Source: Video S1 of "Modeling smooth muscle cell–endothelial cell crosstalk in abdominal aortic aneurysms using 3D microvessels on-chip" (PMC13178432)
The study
The authors grow self-organised microvessel networks in a fibrin gel inside a microfluidic chip, mixing endothelial cells made from healthy human induced pluripotent stem cells with primary aortic smooth muscle cells from control donors or from patients with abdominal aortic aneurysm (AAA), and compare the two kinds of chip.

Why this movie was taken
It is part of the endothelial barrier (permeability) test on live chips at culture day 7. UEA-I lectin (cyan) labels the endothelial vessels; 70 kDa FITC–dextran (green), a fluorescent tracer, was added to the chip inlets. Smooth muscle cells carry no label of their own. Single panel, confocal. The printed clock is HH:MM, from 00:00 to 00:50; 11 frames suggest about 5 min per frame, although the methods state 10 min. Scale bar probably 100 µm, as in the matching figure. The file has no caption: it is probably the control chip from its order (Video 2 would be the AAA chip), but this is not confirmed.

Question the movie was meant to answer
Where is the dextran relative to the vessels and the surrounding gel, and does its distribution change over time?

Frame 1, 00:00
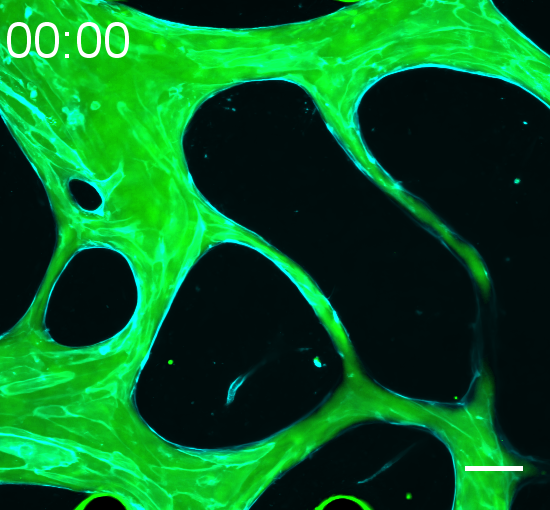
The endothelial cells, derived from healthy iPSCs, have self-assembled into a branched network of tubes within fibrin, and UEA-I lectin outlines their surfaces. Aortic smooth muscle cells share the gel but carry no label, so this movie cannot show whether they wrap the vessels. The 70 kDa dextran, roughly albumin-sized, enters from the inlets and spreads through any lumen connected to them. In other endothelia, intact cell–cell junctions hold back tracers of this size, while loosened junctions or gaps let them seep into the matrix. The test is therefore whether dextran stays inside over the next 50 minutes, as a readout of barrier function and of how smooth muscle cells may influence it.

At the start, the network is already perfused and the barrier is holding: dextran fills wide trunks and narrow branches alike, ends sharply at the lectin-lined walls, and leaves the enclosed fibrin islands almost dark. One thin branch is the exception. Its dextran column fades out, yet faint lectin-lined walls continue to the junction below, where dextran reappears. That stretch is probably pinched, collapsed or not yet open, though it may simply dip out of the focal plane. Isolated lectin-positive fragments in the gel may be endothelial sprouts or debris.

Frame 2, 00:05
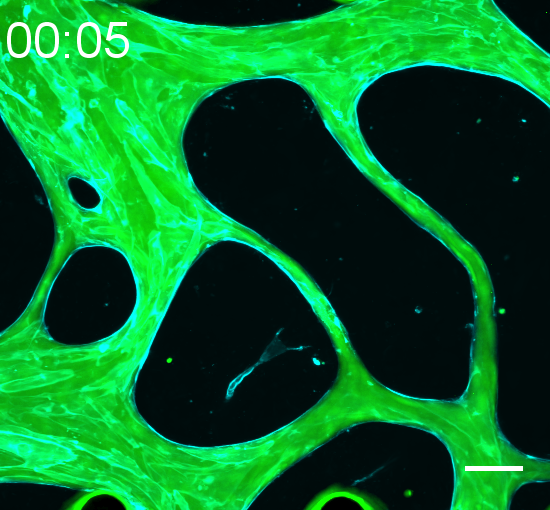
The endothelial barrier is still holding 5 minutes on: dextran fills the vessels up to their lectin-lined walls, and the fibrin islands stay as dark as before, with no haze building outside even the thinnest branches.

The thin branch that seemed interrupted now carries a continuous dextran column down to the junction. Tracer could have entered a newly opened lumen, but the branch's lectin-lined walls sharpened at the same time, and more endothelial outlines came into view across the wide trunks. A shift in focal plane explains all of this better, so the earlier suggestion of a pinched or unopened stretch now looks unlikely; the branch was probably open all along.

One lectin-positive fragment in the fibrin now appears as a faint cell body with several slender processes, probably an endothelial cell that has not joined the network rather than debris. It holds no visible dextran, so it shows no sign of a perfused lumen.

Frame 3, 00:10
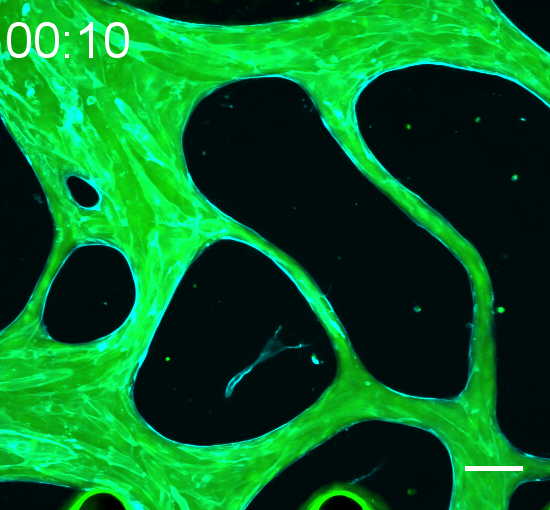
The endothelial barrier shows no visible loosening around the enclosed fibrin islands between 5 and 10 minutes. Dextran still fills wide trunks and thin branches alike, stops at their lectin-lined walls, and feeds no plume into the islands.

The first possible exception lies across the upper trunk, in the strip of gel at the edge of the field. It was dark at 5 minutes and now holds a few very faint patches of dextran. They could be tracer crossing the trunk's wall or arriving through gel beyond the field, and they are too weak to interpret alone.

A few more compact dextran-channel spots show in the fibrin, away from the walls. They are probably debris or particles rather than dextran crossing the endothelium, which would spread as haze. The rim around the round structures at the lower edge, probably chip posts, has a soft outer border reaching slightly farther into the gel; tracer creeping along the post is likelier than vessel leak.

The isolated, probably endothelial cell keeps its shape. Its longest process has paired lectin-positive edges around a dextran-free centre, perhaps an unconnected lumen or simply the cell's outline.

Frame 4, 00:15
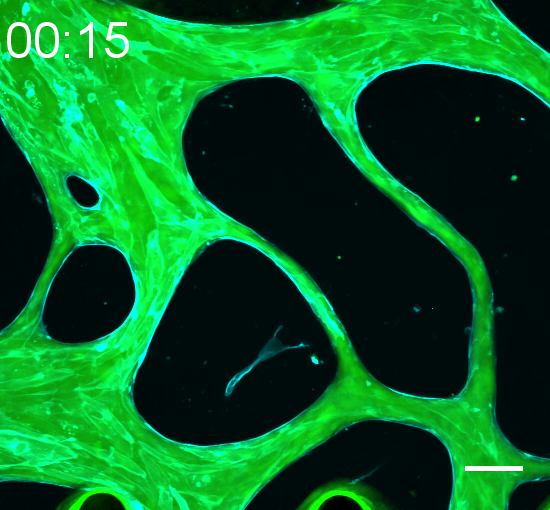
Dextran is now detectable in one part of the gel: a faint haze runs through most of the strip across the upper trunk, at the edge of the field, where only scattered patches showed at 10 minutes. The lectin background there falls at the same time, so out-of-focus vessel signal does not explain it. Either tracer is leaking through the trunk or a vessel out of view, or it is entering from gel beyond the field; the frames cannot tell which.

Elsewhere the barrier still holds, and the enclosed islands are as dark in the middle as beside the vessels. In hydrogels, 70 kDa dextran generally diffuses on the order of 100 µm within 5 minutes, so leaked tracer would spread across an island as a faint haze rather than pile up at the wall. The islands' overall darkness is therefore telling, though leak below the display's sensitivity remains possible.

The compact spots in the fibrin fit the earlier particle reading. One just outside a thin branch fades without leaving a halo, while others dim or disappear and a faint one in the large island brightens. The isolated lectin-positive cell keeps its shape and remains free of dextran.

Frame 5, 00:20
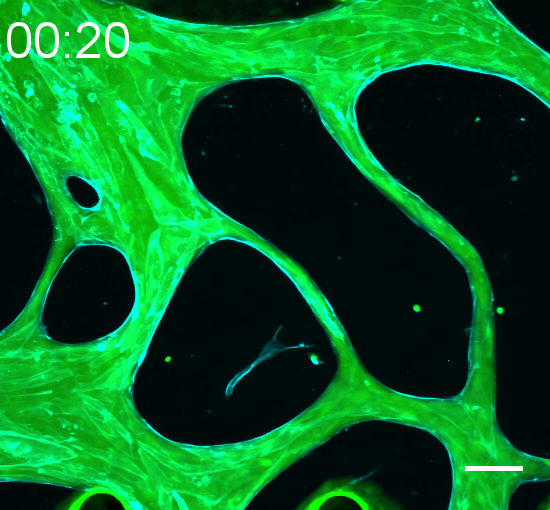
The enclosed fibrin islands still exclude dextran at 20 minutes, and their lectin-lined walls show no break or outpouching. Across the upper trunk, however, the gel strip has about twice the dextran haze of 15 minutes and now fills throughout. Its evenness does not locate the source, because this tracer crosses tens of micrometres within about a minute. The soft haze beside one post at the lower edge also reaches farther into the gel, probably fed from around the post.

Two round, faintly lectin-positive bodies, one in the large island and one just outside the thin branch, now glow in the dextran channel, while another beyond that branch loses that signal but keeps its faint lectin. They are roughly cell-sized, so they may be rounded or dying cells or large fragments. Their dextran-channel signal comes and goes without a halo and is not matched by the lectin, so a simple shift into focus does not fully explain it. Whether the signal is dextran or autofluorescence cannot be told here.

The isolated, probably endothelial cell is unchanged and dextran-free.

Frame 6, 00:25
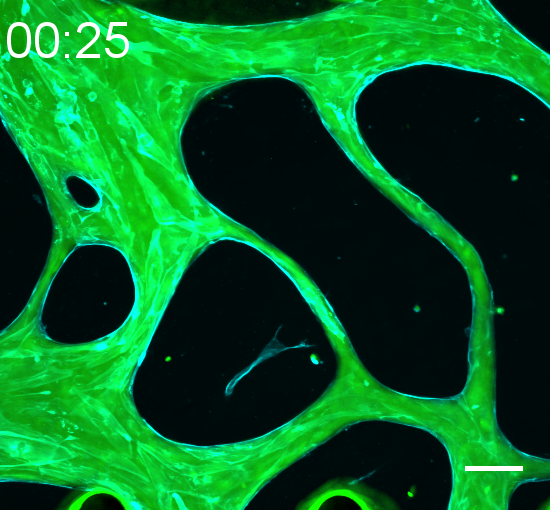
Halfway through the test, the endothelial lining still keeps dextran out of the enclosed fibrin islands, while the gel strip across the upper trunk keeps gaining it. The haze there has reached roughly a tenth of the displayed vessel signal, evenly along the strip. The vessels have lost only a little brightness since 5 minutes, by about 7%, so tracer is still available to leak and the dark islands are not explained by an emptied supply. A slow leak below the display's sensitivity is still possible.

The rounded bodies in the gel again swap their dextran-channel signal. The one in the large island loses most of its bright area but keeps its faint lectin, while the one beyond the long branch, which had gone dark, regains it. Such reversals in place argue against steady uptake of leaked dextran, which should build up. Shifting autofluorescent contents in dying cells, or slightly different focal depths between channels, are likelier, but the movie cannot separate them.

The isolated, probably endothelial cell remains unchanged and dextran-free.

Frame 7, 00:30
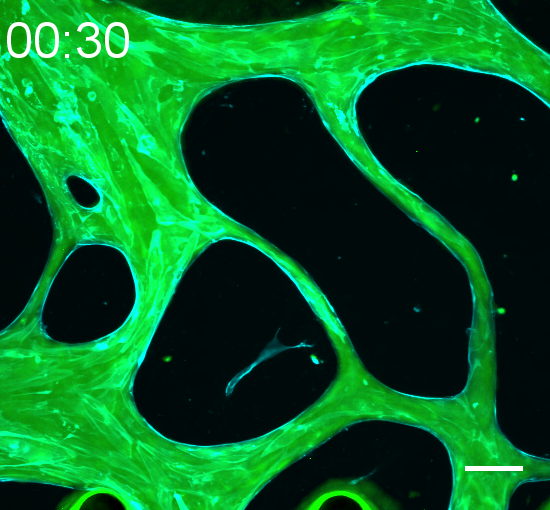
Dextran still stops at the walls around the enclosed islands at 30 minutes, but the gel strip across the upper trunk brightens again, continuing a steady gain since 10 minutes.

The lower part of the long thin branch has lost about a fifth of its dextran signal in five minutes, while its width, about 48 µm, does not change and its lectin stays level. That rules out visible constriction. A small shift of the optical section toward the vessel surface may explain it, since endothelial outlines look sharper, but a local fall in tracer from uneven flow is equally possible. A small hooked lectin-positive projection on its inner wall is clearer; it carries no visible dextran and may be a short endothelial protrusion or a membrane fragment.

The rounded body in the large island has now lost its remaining dextran-channel signal but keeps its lectin, while another beyond the long branch gains that signal. Neither has a halo, which again fits poorly with leaked dextran building up. The isolated, probably endothelial cell is little changed and dextran-free.

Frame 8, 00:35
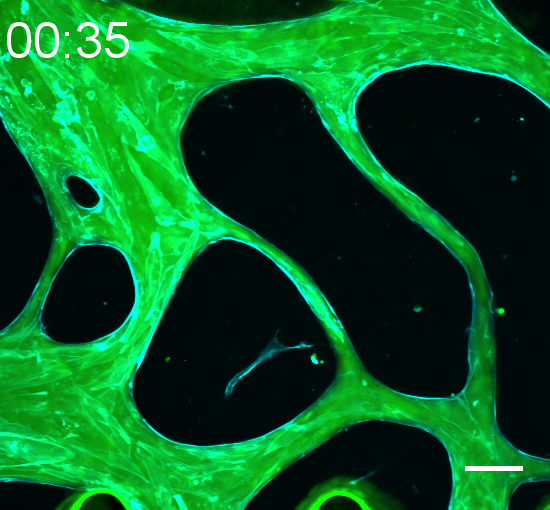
Dextran drops sharply at the bend of the long branch, by about a third in five minutes, and the lower stretch dims a little more. The branch keeps its width, its lectin is steady and the fibrin beside it does not brighten, so neither constriction nor leakage explains the loss. Uneven flow or mixing of tracer in this lumen is plausible, with a small focal shift as the alternative.

The walls around the enclosed islands still hold dextran in. Across the upper trunk the haze in the gel strip persists, and the gel in the neighbouring corner shows a first faint trace.

A small dextran-channel spot sits against the large island's wall near the lower junction. Spots also showed near there at 00:00 and 00:15 and vanished without a halo, so a fragment lodged at the wall is likelier than a newly opened junctional gap.

The rounded body in the large island regains dextran-channel signal on one side only, while the one beyond the long branch loses it but keeps its lectin. The isolated cell's small upper process is now about 9 µm shorter than at 25 minutes, the first sign that it may be retracting.

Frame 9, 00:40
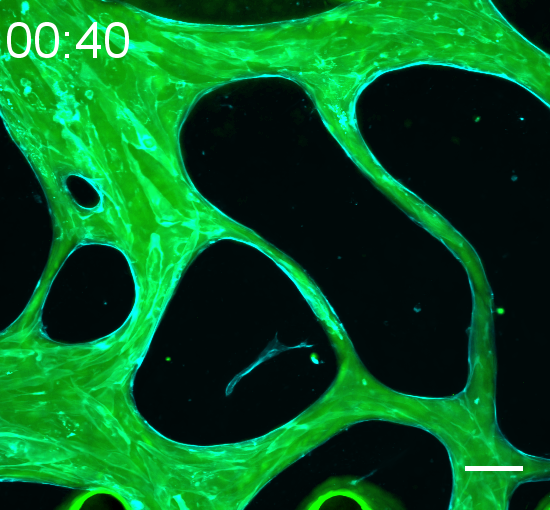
At 40 minutes dextran first becomes detectable inside an enclosed island: a faint, patchy haze lies in the end of the large island nearest the upper trunk, strongest beside the wall and fading away from it. The gel across that trunk, already hazy, brightens again. Tracer may be crossing the trunk's wall or coming round it from the far side through gel out of the plane. The other enclosed islands stay dark beyond their immediate walls.

The small spot against the wall near the lower junction has almost gone without a halo, so a fragment still fits better there than a persisting junctional gap.

In the long branch, dextran recovers slightly at the bend but falls a little more in the lower stretch, while the width holds. The dim zone has therefore moved or spread along the lumen, which favours uneven tracer over progressive constriction, though focus may contribute.

The rounded body in the large island loses its one-sided dextran-channel signal again. The isolated, probably endothelial cell remains dextran-free, and its upper process shortens further.

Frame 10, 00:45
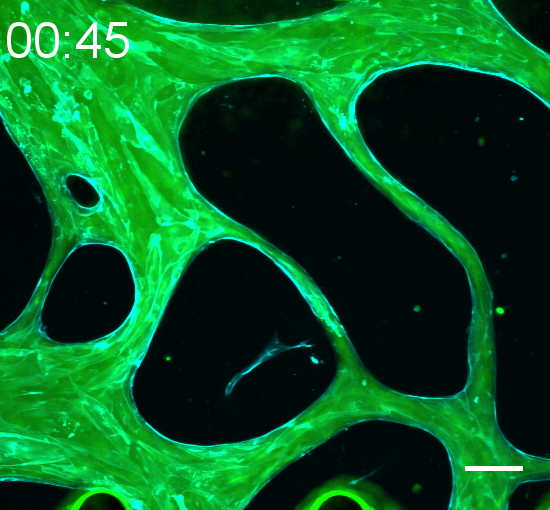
The dextran haze in the large island strengthens and extends at 45 minutes, reaching about 100 µm from the upper trunk. It is still mottled, as the haze across the trunk was when it first appeared, while the island's lectin background keeps falling. Tracer entering the gel therefore explains it better than vessel blur, although a few brighter blurred spots within it may be separate out-of-focus particles. The far end of this island and the triangular island below it stay dark, so the seepage is local to the upper-trunk side.

The wall near the lower junction shows no new signal. The long branch keeps its width and its dim lower stretch recovers slightly, so there is no sign of draining or constriction. Over the vessels as a whole dextran has dimmed by about a fifth since 5 minutes while lectin has not; dilution, bleaching and outflow could all contribute.

The rounded body in the large island regains some dextran-channel signal, whereas the fragment beside the isolated endothelial cell loses its own but keeps its lectin. That lost signal had sat beside the lectin-positive part, so it may have come from a separate particle or another part of a dying cell.

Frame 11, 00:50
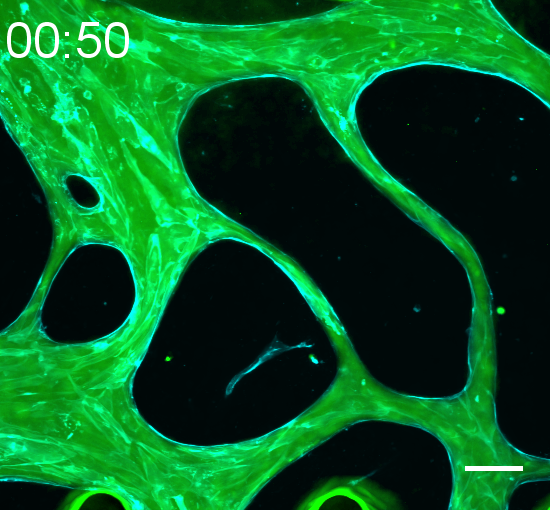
By 50 minutes dextran lies mainly inside the vessels, but part of the gel has clearly gained tracer. The mottled haze in the large island nearly doubles beside the upper trunk and reaches about 140 µm from it. Three successive frames of growth, a gradient away from the trunk and a falling lectin background make seepage likelier than out-of-focus material. The gel strip across the trunk is hazier still, at up to about a quarter of the displayed trunk signal, and the neighbouring corner brightens too. The haze beside the lower-edge post has also broadened, but that probably comes from around the post. The triangular island and far end of the large island remain dark.

The dim stretch of the long branch regains dextran at unchanged width, which argues against collapse. The isolated cell's upper process is now almost 20 µm shorter than at 25 minutes, while the rest of the cell stays in place. The rounded body in the large island loses its dextran-channel signal again and the fragment beside the isolated cell regains its own, so neither shows steady uptake.

Overall, most walls hold back 70 kDa dextran, with slow local accumulation around the upper trunk whose route is unresolved. The unlabelled smooth muscle cells' contribution cannot be judged here.

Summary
Endothelial cells form a connected network of lectin-lined tubes in fibrin, and unlabelled smooth muscle cells share the gel. Dextran enters from the inlets, and the endothelial lining limits how much reaches the matrix. At 00:00 the network is already filled and the gel is dark. One thin branch appears interrupted, but from 00:05 it carries continuous dextran while its walls sharpen, so a focal shift is likelier than a lumen opening.

Most islands then stay dark, but dextran slowly appears around the upper trunk. The gel strip across the trunk, at the edge of the field, gains faint patches at 00:10 and an even haze from about 00:20 that grows to 00:50. The nearby end of the large island follows from 00:40, and its haze reaches about 140 µm from the trunk by 00:50. Lectin background falls in both places, so vessel blur does not explain this. Vessel dextran dims by about a fifth from 00:05 to 00:50 while lectin stays level. The long branch dims most, around 00:30–00:40, then partly recovers at constant width.

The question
Dextran lies mostly inside the vessels, and its distribution does change: it accumulates slowly and locally in gel around the upper trunk. The dark triangular island throughout, the strip at 00:05, 00:20 and 00:50, and the large island at 00:35 and 00:50 show this best. The movie cannot say whether tracer crosses the trunk's wall, leaks from vessels out of view or enters through gel beyond the field. The display also hides weak signal, so a permeability value needs raw intensities. In the paper's Video 2, by contrast, every gel region fills and its displayed dextran nearly matches the lumens by 00:50. That shows what widespread leak looks like, but the chips' identities are unconfirmed and one field each is not a comparison. In a related chip, networks without smooth muscle cells leaked more 70 kDa dextran (PMC8452600); this movie does not show what the unlabelled cells do.

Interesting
1. Rounded bodies keep faint lectin while their dextran-channel signal switches. The one just outside the long branch is bright from 00:05 onward except at 00:15, and another beyond that branch peaks at 00:30 and is almost dark from 00:35. They could be dying cells, but channel or focus offsets could mimic switching. Confidence in the cause is low. Dextran-free controls, z-stacks and death dyes would test this.

2. The isolated lectin-positive cell shortens its small upper process by almost 20 µm between 00:25 and 00:50 while the rest of it stays in place. It may be retracting after failing to join the network, or the tip may be leaving focus. Confidence is moderate. Longer 3D imaging with endothelial and smooth muscle labels would help.

3. A lectin-lined gel island about 65 µm long and 35 µm wide persists within a wide trunk. It may be matrix left between vessels that merged, rather than a splitting pillar. The structure is clear; its origin is a guess. Imaging from seeding to day 7 would distinguish fusion from splitting.

